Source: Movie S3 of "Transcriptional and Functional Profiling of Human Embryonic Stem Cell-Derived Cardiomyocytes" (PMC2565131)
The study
The authors differentiate human embryonic stem cells (H9 line) into cardiomyocytes through embryoid bodies and Percoll density-gradient enrichment. They compare gene expression across the stages with that of primary human fetal heart cells, and follow the derived cells after transplantation into injured mouse hearts.

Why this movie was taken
It shows the primary reference cells, cardiomyocytes isolated from the left ventricle of human fetal hearts. The hearts used for the arrays were 19 to 21 weeks; the age of the sample filmed is not stated. Companion movies show an embryoid body and Percoll-purified stem cell-derived cells. The supporting files are listed out of numerical order (S1, S3, S2), so a swap with the purified-cell movie cannot be fully excluded. Single panel, transmitted light (apparently phase contrast), 171 frames of 640 by 480 pixels. No fluorescent marker or treatment is described; colour tints are not labels. Frame interval, duration and scale are not given, and no clock or scale bar is visible.

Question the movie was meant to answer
What activity, if any, do these cells show in culture, and how is it distributed across the field and over time?

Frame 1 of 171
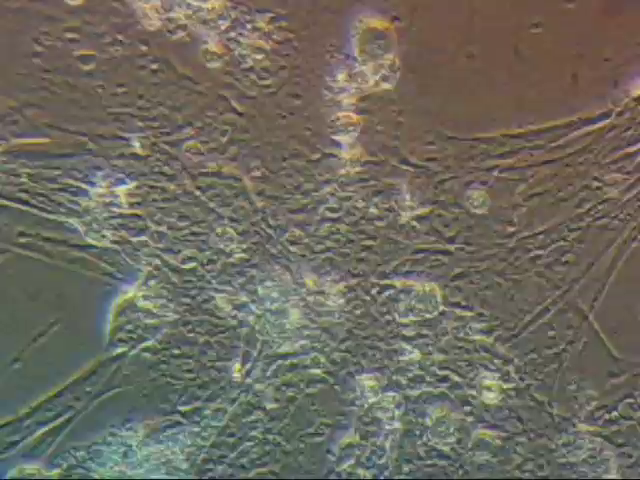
Heart cells taken from the left ventricle of human fetal hearts have settled into a crowded, interconnected culture, and the film asks whether they still contract and whether they do so together. The dense central sheet is packed with small, granular, refractile cells, and from its margins long, taut strands cross the bare substrate toward neighbouring cell masses. These strands are probably elongated cells, myocytes or fibroblasts, bundled under tension; phase contrast alone cannot separate the two, and ventricular isolates usually contain both. The bright rounded bodies and clumps on top are probably loosely attached or dying cells left from dissociation.

In cardiomyocytes generally, an action potential opens L-type calcium channels, the entering calcium releases more from the sarcoplasmic reticulum, and myosin then shortens the sarcomeres. Gap junctions pass the depolarization between cells, so a connected sheet can beat as one, whereas poorly coupled islands keep their own rhythms. Fetal ventricular cells in culture often fire spontaneously.

A single frame cannot show beating, nor whether the sheet is at rest or shortened at this moment. The continuity of the sheet makes coordinated shortening possible, but strands and passive cells could also simply be tugged by active neighbours, which later frames must distinguish.

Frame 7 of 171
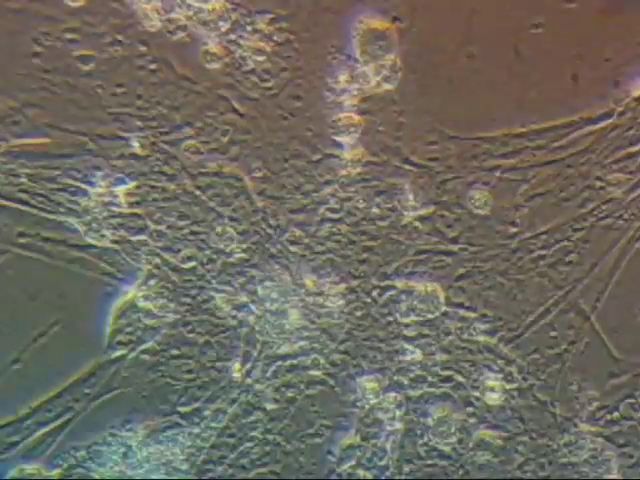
The right half of the sheet is already moving as filming starts, and its cells spread outward, which most likely is the relaxation of a contraction that began before the first frame. The movement starts within the first few frames and speeds up smoothly. The rounded cells in the upper right lead, and the boxy clump follows. The tissue between the central patch and the clump lengthens by roughly 2 to 3%, and the inner ends of the right-hand strands swing outward. The patch and the curved left margin shift much less, and debris on the bare substrate holds still, so the cells are moving and the stage is not.

A gradual, accelerating release fits muscle letting go, as calcium is pumped back into the sarcoplasmic reticulum and cross-bridges detach while stretched strands and matrix re-extend the sheet. The opposite reading, myocytes or fibroblasts in the right-hand strands actively pulling the sheet outward, would move the cells the same way.

With one direction seen so far, the two cannot be told apart for certain. A later pull in the opposite direction, from a settled state, would identify this as relaxation. The rounded cells are likely passive passengers.

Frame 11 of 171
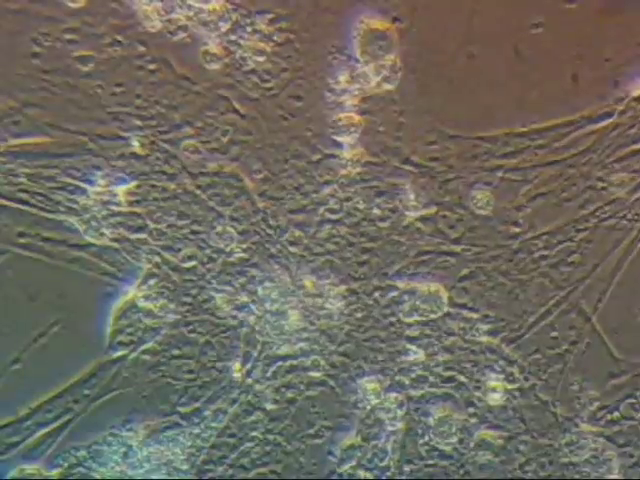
The right half of the sheet lengthens at its fastest, so the release that opened the film is passing its midpoint. The boxy clump and the bright cell below it move steadily toward the right-hand fan of strands, most quickly around frames 8 and 9, and slow by frame 11. The central patch also moves, sliding away from the upper cell mass, while the left margin has barely started. Between patch and clump the tissue has almost regained its longest length so far.

The rounded cells in the upper right have moved too, and the far end of the fan shifts outward toward its convergence. That suggests cells in or beyond the fan are still pulling after the tissue near the clump has let go. The sheet may therefore be held between contracting groups that release at different times, though a passive elastic pull by the strands would also draw these cells outward.

A speed that rises and then falls suits a muscle relaxation better than a one-step jerk. With no opposite movement yet and no known frame interval, slow traction by fibroblasts is not excluded.

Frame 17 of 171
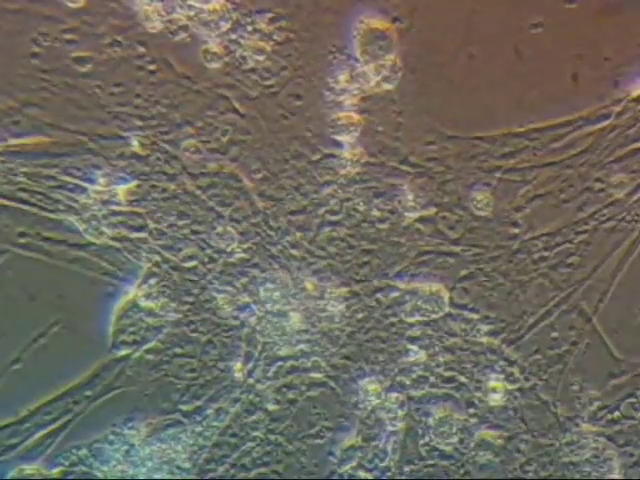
The left half of the sheet now lets go after the right, so release passes across the tissue in a definite order. The curved left margin and the central patch, which had hardly returned before, move toward the right half through frames 11 to 17. The boxy clump adds only a slow last portion and nearly stops.

The upper right reverses at the same time. Its rounded cells and the outer part of the fan slip back inward after their outward excursion. This is what would follow if cells in or beyond the fan had kept pulling after the centre relaxed and are now relaxing themselves. On the left, the late movement is probably release of a pull directed away from the centre.

An order of right first, then centre and left, could reflect myocytes whose calcium transients end at different times, or slow viscoelastic recoil through cells and matrix. In sheets of stem cell-derived heart cells, relaxation also starts in one region and spreads, which those authors attribute to regional differences in calcium uptake [PMC7511828]. Calcium was not imaged here, and beating still needs a repeat.

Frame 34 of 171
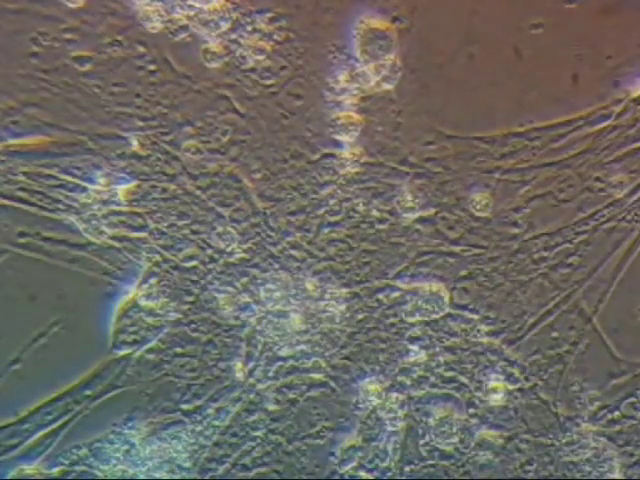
The culture comes to rest and stays there, as heart cells do between beats. A last trace of movement ends by about frame 20. After that the boxy clump, the central patch, the curved left margin and the upper right cells all keep their positions to frame 34.

This rest supports the release reading. In cardiac muscle generally, calcium is pumped back into the sarcoplasmic reticulum, the sarcomeres re-lengthen and the cells stay long until the next action potential. The present shape is therefore probably the diastolic one, and the movement since the first frame was relaxation from a contraction already under way when filming began. A slow, one-time traction by fibroblasts, or a settling of the culture, would also leave the cells here. A fresh, repeatable pull from this position would decide between them.

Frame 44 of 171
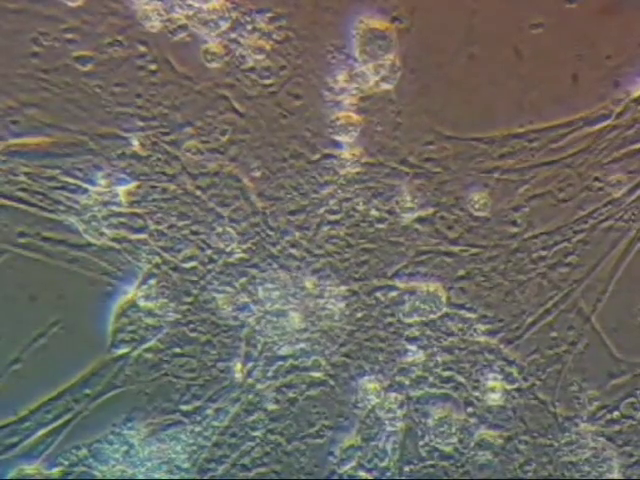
The whole sheet contracts from rest, the first pull opposite in direction to the opening movement and the strongest sign so far of a heartbeat. The cells hold still through frame 41. From frame 42 the boxy clump, the rounded cell above it and the bright cell below it move inward, and by frame 44 the tissue between the central patch and the clump is already about 1.4% shorter. The patch moves too, toward the upper cell mass. The left margin slips outward and the bright cells of the upper left move toward that margin.

These movements start within about one to two frames of each other across the field. In cardiac tissue, a spreading action potential triggers calcium release almost together in coupled cells, and that is the likely cause, although elastic linkage can also carry a pull quickly.

The contraction sets off at nearly full speed, whereas the opening release built up gradually. That contrast, and the rest between them, identify the outward movement as relaxation. Not all cells converge on one point, so more than one contracting group is probably pulling on the sheet.

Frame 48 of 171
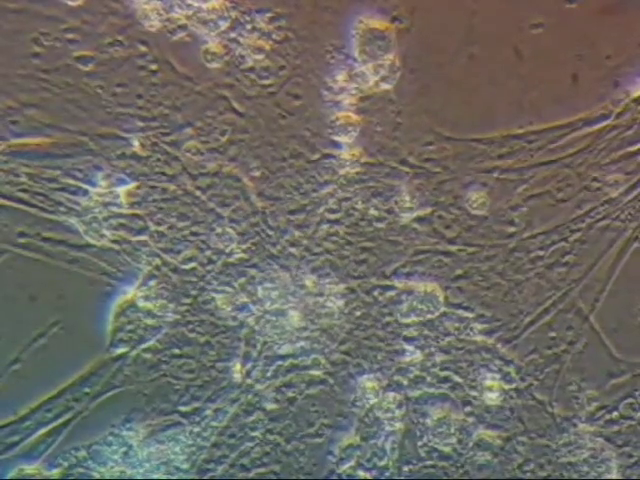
The sheet keeps shortening and has not yet reached its peak. The boxy clump and the bright cell below it roughly double their inward travel between frames 44 and 48, and the tissue between patch and clump goes from about 1.4% to 3.2% shorter. The movement slows only slightly. The central patch is drawn further toward the upper cell mass, and the left margin slides further outward.

Underneath, probably, calcium-activated cross-bridges in myocytes between patch and clump are shortening sarcomeres. On the right, the stretch between the clump and the inner strands lengthens by about 1%, so it is being loaded, and it can store the elastic force that will later re-extend the sheet.

The left margin moves with the right half, not toward it. Shortening between patch and clump alone cannot push that margin outward, so another group of cells, at or beyond the left side, is probably contracting in the same beat. Rounded cells on the surface are likely carried along. A return outward followed by another inward pull is still needed to establish repeated beating.

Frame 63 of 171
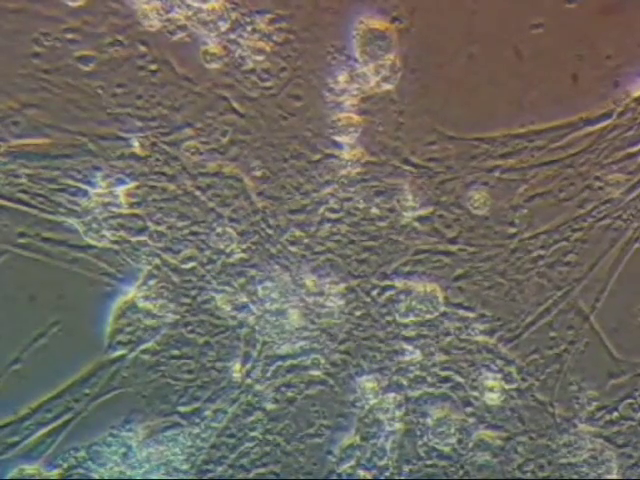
The sheet completes its contraction, holds it briefly and then begins to relax from the upper right. The boxy clump goes on moving inward to about frames 57 and 58. There the tissue between patch and clump is 5% shorter than at rest and the clump has travelled about a quarter of a rounded cell's width. This depth equals that of the first frame, so filming did begin in a contraction.

Relaxation is not simultaneous. The cells in the upper right turn back from about frame 54 and have returned most of the way by frame 63, while the clump has only just started and the patch and left margin still hold. Contraction started together, but release does not.

The sequence of release, rest, contraction, hold and release weakens a one-time traction or a nudge and favours a beat. Probably calcium is being pumped back into the sarcoplasmic reticulum and cross-bridges are detaching, first in or near the upper right. A region that is merely released earlier by its neighbours would look the same. Another inward pull is still needed.

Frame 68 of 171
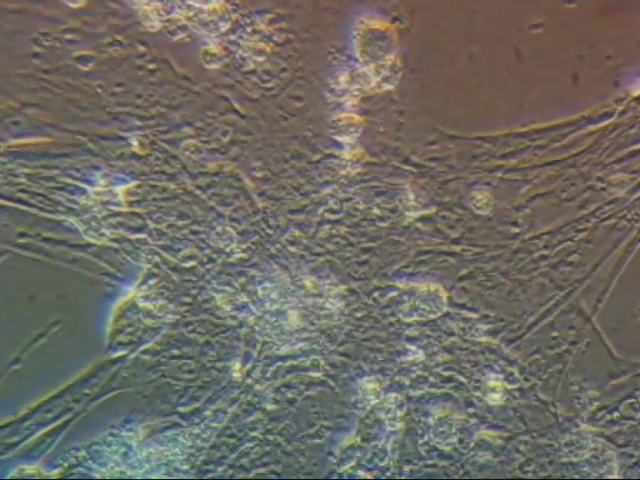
The right half of the sheet relaxes at its fastest, and release spreads from the upper right through the boxy clump toward the centre. The clump covers more than half of its return between frames 63 and 68, with its quickest movement near frame 66. The tissue between patch and clump regains most of its length. The central patch has begun to slide back, while the left margin is only starting.

The upper right cells now pass beyond their resting place, toward the fan, and the fan's outer part shifts toward its convergence. The same excursion appeared near frame 10. Recoil to rest would not carry them past it, unless something in or beyond the fan is still pulling after the centre has let go. Probably a contracting group there relaxes later, and for a few frames nothing balances it.

The clump's delay behind these cells is therefore part of a graded order across the sheet, whether set by later calcium reuptake or by the mechanical pull of its neighbours. Stretched strands and matrix probably help re-extend the tissue. The repeated release strengthens the case for a beat, though a second inward pull is still missing.

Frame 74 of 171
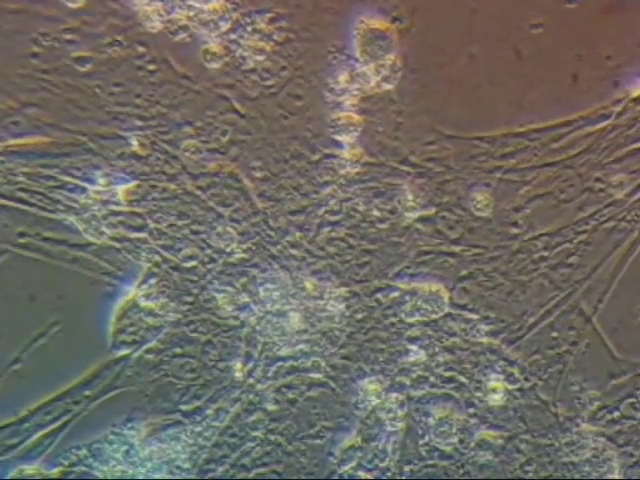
The left half of the sheet and the centre now relax, last in the order. The curved left margin moves toward the centre and regains most of its resting position by frame 74. The central patch slides back with it, and the boxy clump finishes all but a small part of its return. The upper right cells and the outer fan slip back inward from their excursion, while debris on the bare substrate stays still.

The same sequence of right, then centre and left, with the upper right turning back, ran between about frames 7 and 17. Its repetition 57 to 58 frames later points to a recurring mechanical cycle, as expected of spontaneous beating, and argues against a one-time traction.

The margin's inward movement is itself relaxation, because that margin was carried outward during the contraction. A pull at or beyond the left side, most likely in the lower left where the tissue is last to return, probably outlasts the one between patch and clump. Passive recoil delayed by viscous matrix would look similar, and conduction delay cannot be inferred from motion alone.

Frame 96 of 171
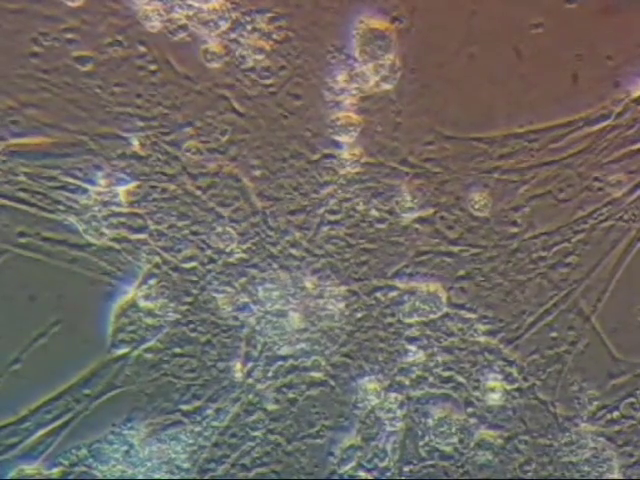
The whole sheet contracts a second time after a long rest, the repeat my earlier notes were waiting for, so this tissue is very probably beating. A slow tail of re-lengthening fades by about frame 85, and the cells hold their extended position through frame 93. From frame 94 the boxy clump and the cells above and below it move inward. By frame 96 the clump has made about a third of the travel seen in the first contraction. The central patch moves toward the upper cell mass and the left margin slips outward from the same frame.

The onset comes 52 frames after the first, and the same regions move the same ways. That makes slow fibroblast traction or a chance nudge unlikely, and confirms the inward state as systole and the extended state as diastole. Probably a spontaneous action potential has triggered calcium release in several connected groups of myocytes nearly at once. Where it started, and the rate in real time, remain unknown.

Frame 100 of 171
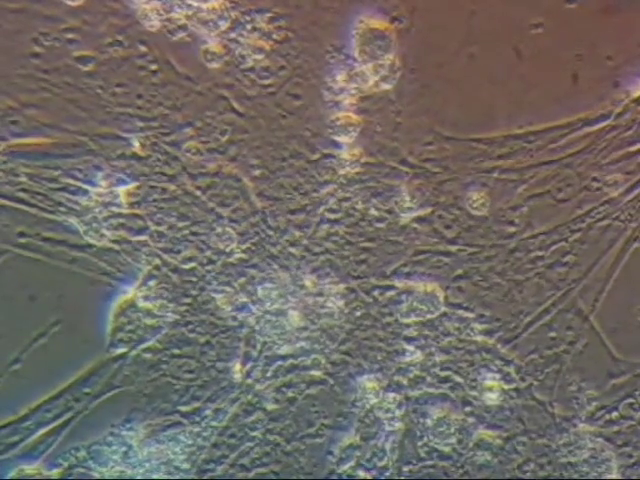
The second contraction is still building, and it follows the course of the first almost exactly. The boxy clump, the rounded cell above it and the bright cell below it go on moving inward without a plateau by frame 100. The clump has then travelled as far as it had at the same stage, frame 48, of the first beat. The central patch is drawn further toward the upper cell mass while the tissue between patch and clump narrows and the inner strands on the right are stretched. Calcium-activated cross-bridges in myocytes there are the likely motor.

The left margin continues outward, nearly doubling its travel since frame 96, so its movement is a regular part of the contraction and is the reverse of its inward return near frame 74. Shortening between patch and clump would not push it that way. A second group at or beyond the left side is probably contracting in the same beat. The repeat supports beating, but near-simultaneous movement can be mechanical as well as electrical, so synchrony of excitation cannot be read from motion alone.

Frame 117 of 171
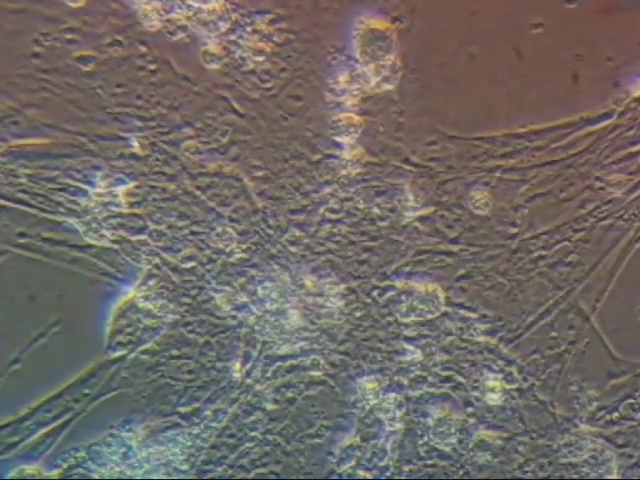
The sheet completes its second contraction and begins to relax, repeating a whole cycle of shortening, plateau and release. The boxy clump goes on moving inward to about frame 108, where the tissue between patch and clump is again 5% shorter than at rest. The upper right cells turn back first, before frame 110, and by frame 117 the nearest have already passed their resting place. The clump has given back about a third of its travel, the central patch has just begun, and the left margin still holds.

The clump reached this same point of its return at frames 7, 65 and 117, so the cycles are 58 and then 52 frames long, similar but not identical. Depth and order of release repeat closely, as expected of one tissue excited again and again.

Probably a sustained action potential and calcium transient hold the tension, then calcium reuptake and cross-bridge detachment begin in or near the upper right while stretched strands re-extend the sheet. The repeated order suggests fixed regional differences, either in how long myocytes stay active or in local stiffness and attachment.

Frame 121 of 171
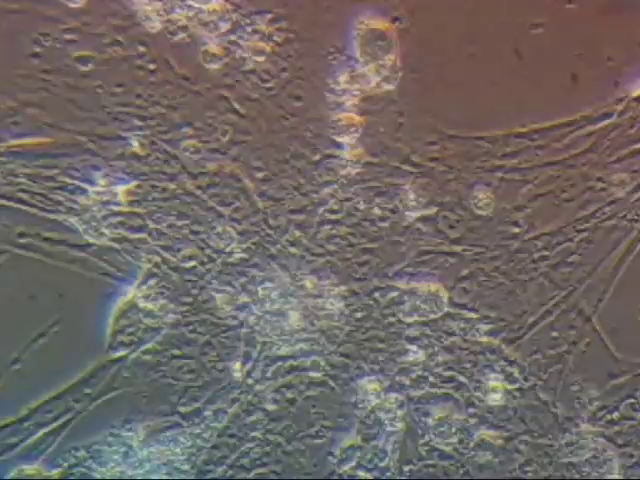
The right half of the sheet goes through the fastest part of its relaxation, and the boxy clump now follows the upper right cells outward. Between frames 117 and 121 the clump and the small bright cell below it cover nearly half of their return, so the tissue between patch and clump is almost back to its resting length. The central patch slides back as well. The curved left margin is only starting its inward return in the last frame.

The upper right rounded cells again overshoot their resting place toward the fan, and the fan's outer part shifts with them. This has now happened in all three relaxations, so it belongs to the beat. A pull in or beyond the fan probably outlasts the one between patch and clump.

The clump also followed the upper right late near frames 63 to 68. Its place in a repeated order supports a fixed regional difference over a chance effect. Calcium is probably being cleared and cross-bridges detaching, while stretched strands supply part of the restoring pull. Later relaxation of nearby myocytes and tighter attachment would look the same.

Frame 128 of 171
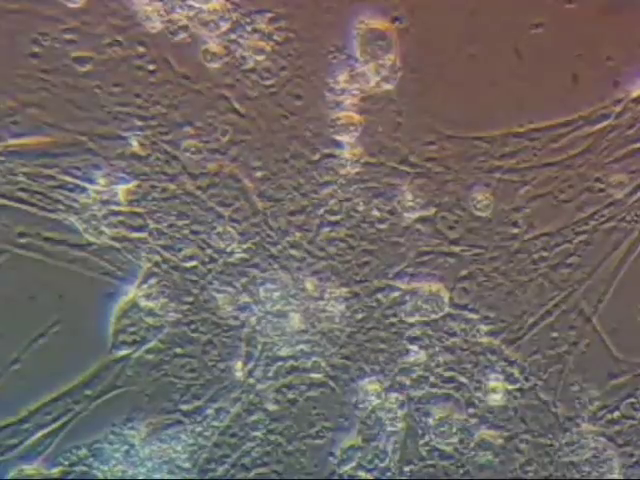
The left half of the sheet makes its inward return, completing the relaxation sequence for a third time. The curved left margin and the central patch move back to within a trace of their resting places by about frame 128. The boxy clump finishes the last quarter of its return, and the upper right cells and fan slip back from their overshoot.

The same right-then-left order appeared near frames 11 to 17 and 68 to 74, so it is a stable property of this tissue. It could reflect myocytes on the left whose activity lasts longer, or slow viscoelastic recoil passing through cells and matrix.

Both halves return in the same direction because both were carried the other way in the contraction. Myocytes shortening only between patch and clump should let the left margin slip outward as they relax, so that cannot be the sole motor. A second contracting group at or beyond the left side, probably toward the lower left, fits better. The overshoot and return of the upper right suggest a third, in or beyond the fan. These are inferences from movement; cell types and calcium were not imaged.

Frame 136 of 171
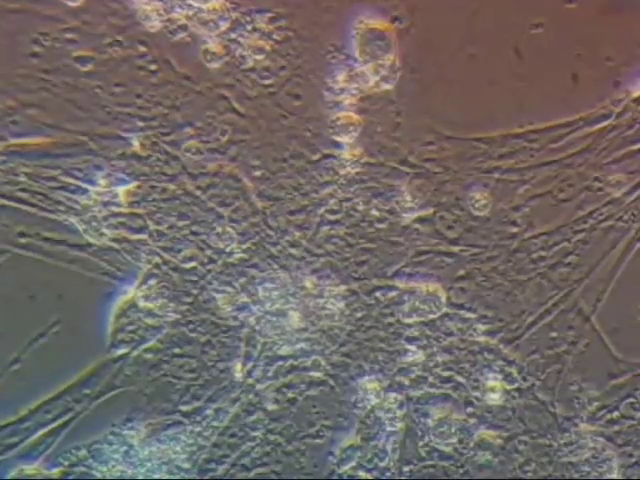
The whole sheet begins a third contraction, and it comes early, so this tissue beats repeatedly but not at a fixed interval. The cells hold their extended position only through frame 133. From frame 134 the boxy clump and the cells above and below it move inward, and by frame 136 the clump has made over a third of a full contraction. The central patch moves toward the upper cell mass and the left margin slips outward from the same frame.

Contractions began at frames 42, 94 and 134, so the interval shortened from 52 frames to 40. The lost time came from the rest, which fits an earlier spontaneous depolarization, either in local pacemaker-like myocytes or arriving from outside the field. In fetal and neonatal mouse ventricular cultures, the site that starts each beat often switches, and beat intervals vary [PMC9541716]. Uneven frame timing could also contribute.

The left margin's outward slip is clear and has accompanied each onset. Both halves again move together, favouring more than one contracting group over a motor only between patch and clump.

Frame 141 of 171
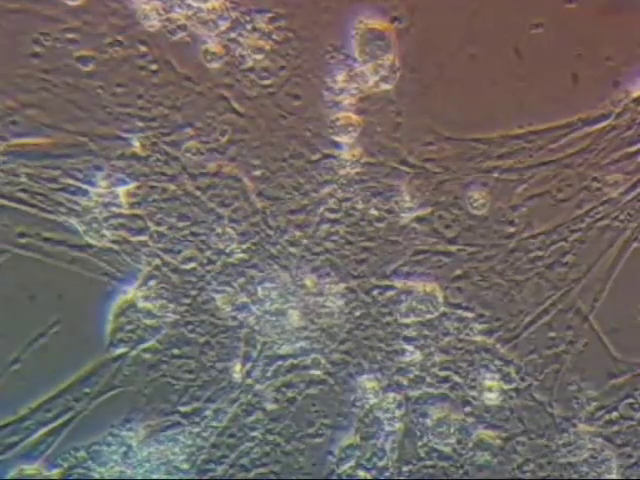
The sheet carries its third contraction most of the way, so the early beat develops into a full pull and not an abortive twitch. The boxy clump, the rounded cell above it and the bright cell below it keep moving inward through frame 141, slowing but not yet level, when the clump has made over four-fifths of the travel of the earlier beats. The central patch is drawn further toward the upper cell mass, the tissue between patch and clump shortens, and the inner ends of the right-hand strands follow the clump inward.

A shorter rest has therefore not visibly changed the course of shortening. That suggests the myocytes' sarcoplasmic reticulum had refilled enough to release calcium again, with cross-bridges now working against the strands, though force and calcium were not measured.

The left margin slips further outward, by about as much again as up to frame 136. Its share of the beat is thus reproduced as well, which supports a pull at or beyond the left side acting together with the one between patch and clump.

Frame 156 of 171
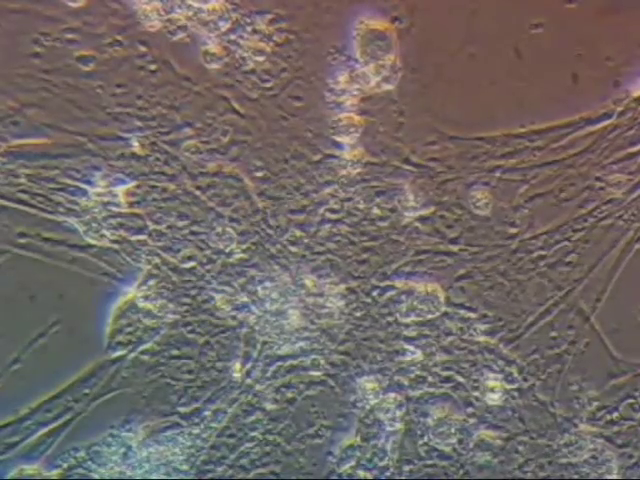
The sheet completes its third contraction, holds it and begins to relax, so the early beat also runs its full course. The boxy clump reaches its innermost position near frame 148, with the tissue between patch and clump again about 5% shorter than at rest. The upper right cells turn back first, from about frame 145, and pass their resting place by frame 156. The clump has by then given back about a third of its travel, while the left margin still holds.

From onset to this stage of the clump's return took 23, 23 and now 22 frames, although the preceding onset interval fell from 52 frames to 40. In heart muscle, action potential and calcium transient set twitch duration, while pacemaker depolarization or arriving impulses set the rest, so a constant contraction with a variable rest fits cardiac beating. Depth was preserved too.

Probably calcium reuptake is now releasing cross-bridges, first near the upper right, and the stretched strands are beginning to re-extend the sheet, though neither was measured.

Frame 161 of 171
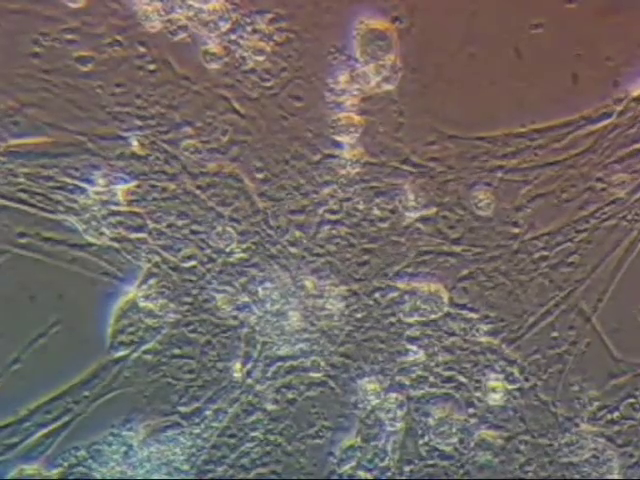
The sheet goes through the fast part of its third relaxation, and release reaches the centre and then the left. The boxy clump and the bright cell below it cover nearly half of their return between frames 156 and 161, so the tissue between patch and clump is almost at its resting length. The upper right rounded cells overshoot toward the fan as before. The central patch is sliding back, and the left margin has started inward, reaching about half of its return.

The clump has now followed the upper right in every relaxation filmed, including this one after a short rest. That favours a fixed cause, probably regional differences in how long myocytes stay active or in attachment and stiffness, as calcium falls, cross-bridges detach and the stretched strands recoil.

The right-then-left order has thus survived the change in rhythm, with both halves again returning the same way. That keeps open a separate pull at or beyond the left side that outlasts the one between patch and clump.

